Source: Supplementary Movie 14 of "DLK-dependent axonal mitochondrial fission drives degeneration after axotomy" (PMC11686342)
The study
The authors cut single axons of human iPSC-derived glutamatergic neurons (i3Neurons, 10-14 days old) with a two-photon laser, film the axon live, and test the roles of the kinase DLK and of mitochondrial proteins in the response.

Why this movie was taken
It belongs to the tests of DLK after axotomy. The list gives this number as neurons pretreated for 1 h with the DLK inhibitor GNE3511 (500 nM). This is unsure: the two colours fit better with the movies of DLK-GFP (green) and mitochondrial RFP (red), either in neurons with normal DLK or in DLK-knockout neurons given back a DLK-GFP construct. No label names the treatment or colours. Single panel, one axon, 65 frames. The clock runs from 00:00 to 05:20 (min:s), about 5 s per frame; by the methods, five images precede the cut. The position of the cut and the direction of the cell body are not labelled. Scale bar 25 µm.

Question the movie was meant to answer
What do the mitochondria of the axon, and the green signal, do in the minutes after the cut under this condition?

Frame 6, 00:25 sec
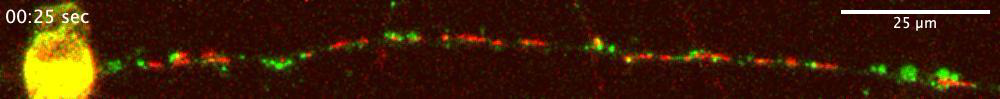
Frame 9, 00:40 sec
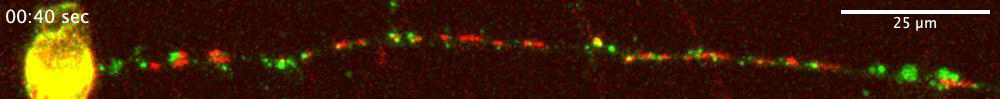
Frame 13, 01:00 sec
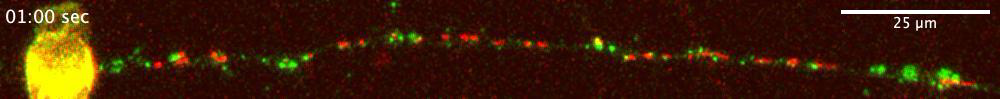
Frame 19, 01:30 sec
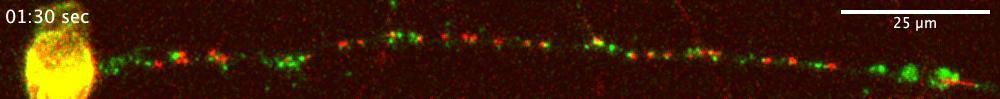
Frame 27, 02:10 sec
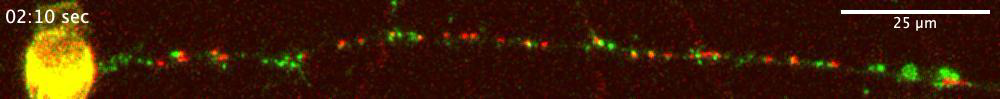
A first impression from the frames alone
Mitochondria contract from one end, and the retracting end differs between early and late responders. Frames: most early responders draw in the cut-facing end while the far end holds its place. The two slow responders (about 105 and 145 µm) instead shorten from the end away from the cut. Inference: each mitochondrion has one anchored end, or early contraction is triggered at the end that first meets the signal, and the late form is a different process without that polarity. One-ended shortening is not what simple symmetric swelling or rounding predicts.

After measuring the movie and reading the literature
Mitochondria near a cut often shorten one-sidedly
After a human nerve fibre is cut, 9 of 13 longer mitochondria in this fibre shortened mainly from one end, but the side showed no proven link to the cut or to early versus late response, and one of three other fibres hardly showed it.

What fails first: the link between the retracting end and the cut, and the early/late contrast, are not supported. What remains is that mitochondria in this axon often shorten one-sidedly. The cause is untested.

After the cut, elongated mitochondria draw up into dots. Kymographs show that many do not shrink evenly. At 40, 92, 111 and 122 µm the cut-facing end comes in by 10-19 px (1.7-3.2 µm) while the far end moves 1-4 px; at 103 µm the far end comes in; at 144 µm both do.

Mitochondria also drift as whole bodies: compact ones shift a median 2-4 px away from the cut, while most green spots barely move. Subtracting this turns a raw 18 of 20 cut-facing into 9 of 13 (p=0.31). Nine of 13 remain strongly one-ended, six cut-facing and three far. Symmetric shrinkage plus the measured drift predicts 2.3 of 13 (p<0.0001); without the two 'late' mitochondria it is 7 of 11 against 2.2 (p=0.001). If drift scatter is assumed larger, one time window loses significance (p=0.07).

Other axons limit the claim. After a rougher correction, one-ended shortening is found in 6 of 7 mitochondria in the file numbered Movie 11 and 4 of 6 in Movie 15, but only 1 of 7 in Movie 13. Raw direction also differs: 4-5 of 7, 6 of 6 and 0 of 7 cut-facing, pooled 11 of 20.

The early/late contrast rests on two mitochondria, the longest in view. The one at 103 µm starts with its neighbour and merely takes longer; it lies in a crowded stretch and may be two overlapping organelles. The one at 144 µm is a thin tail drawn into a body beside large green vesicles. Asymmetry does not follow half-time (p=0.45), and an early responder at 62 µm shortens mainly from the far end.

A local hold on one part of the tubule would explain this, but it is inference: brightness before the cut does not predict the held end (p=0.32), and the larger scatter of long mitochondria is not significant (p=0.26).

The paper reports rapid shrinkage and plots length (Fig. 1); Figs 2 and 7 and Supplementary Figs 1-2 add fission, calcium and DLK, not ends. The nearest independent paper, PMC8209475, measures whole length and fission. Following many axons with an independent drift marker, with and without syntaphilin, would test anchoring.

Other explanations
1. Contraction triggered at the end that first meets the injury signal. For: raw 18/20 here, 6/6 in Movie 15. Against: raw 0/7 in Movie 13, mixed in Movie 11, 9:4 (p=0.31) after drift subtraction. The 9:4 leaves a weak bias possible. Probability 0.15.
2. A distinct late process with other or no polarity. For: two slow mitochondria with far-end retraction. Against: n=2; one starts with its neighbours, one is two-ended, both are the longest, no correlation of asymmetry with onset. Probability 0.05.
3. Symmetric shrinkage plus variable translation of each mitochondrion. For: fits Movie 13 (1/7 one-ended), slopes near 0, and not excluded at frames 20-24 if translation is 2.5 px (p=0.07). Against: 9/13 vs 2.3 expected with measured translation; cases such as +15.1/+0.4 and -1.9/+16.2 px. Probability 0.2.
4. Bleaching or threshold artefact. Red sums fall to 28-66%. Against: edges set relative to current brightness and visible by eye in kymographs. Probability 0.03.

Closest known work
PMC11686342 (opened, the source): same axons, shortening and fission after laser axotomy; ends not analysed.
PMC8209475 (opened, excerpts; nearest independent paper): axotomy gives shorter, Drp1-dependent fragmented axonal mitochondria, graded from the lesion, requiring mitochondrial calcium uptake; measures whole length and fission rate, no end-resolved data in the passages read.
What is left as new: only that shortening is often one-ended, with a side not tied to the cut.
Abstract openings only: PMC12211560 (sphere-tubule shape model), PMC4930613 and PMC6751374 (syntaphilin docking of axonal mitochondria).

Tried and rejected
Stage drift: most green spots move only 0-2 px, two up to 3 px. Bright end retained: not significant. Early/late polarity: not significant. Uniform anchor side: slopes near 0. Larger scatter of long mitochondria: Levene not significant. An earlier count of one-ended shortening in Movie 15 (6/6) was inflated by drift and is replaced by 4/6. Limits: seven compact reference mitochondria, some with one-ended change themselves; several 'objects' are pairs or split during filming; no independent drift marker in the other movies; DLK KO not measured; no test of cause is possible with these files.

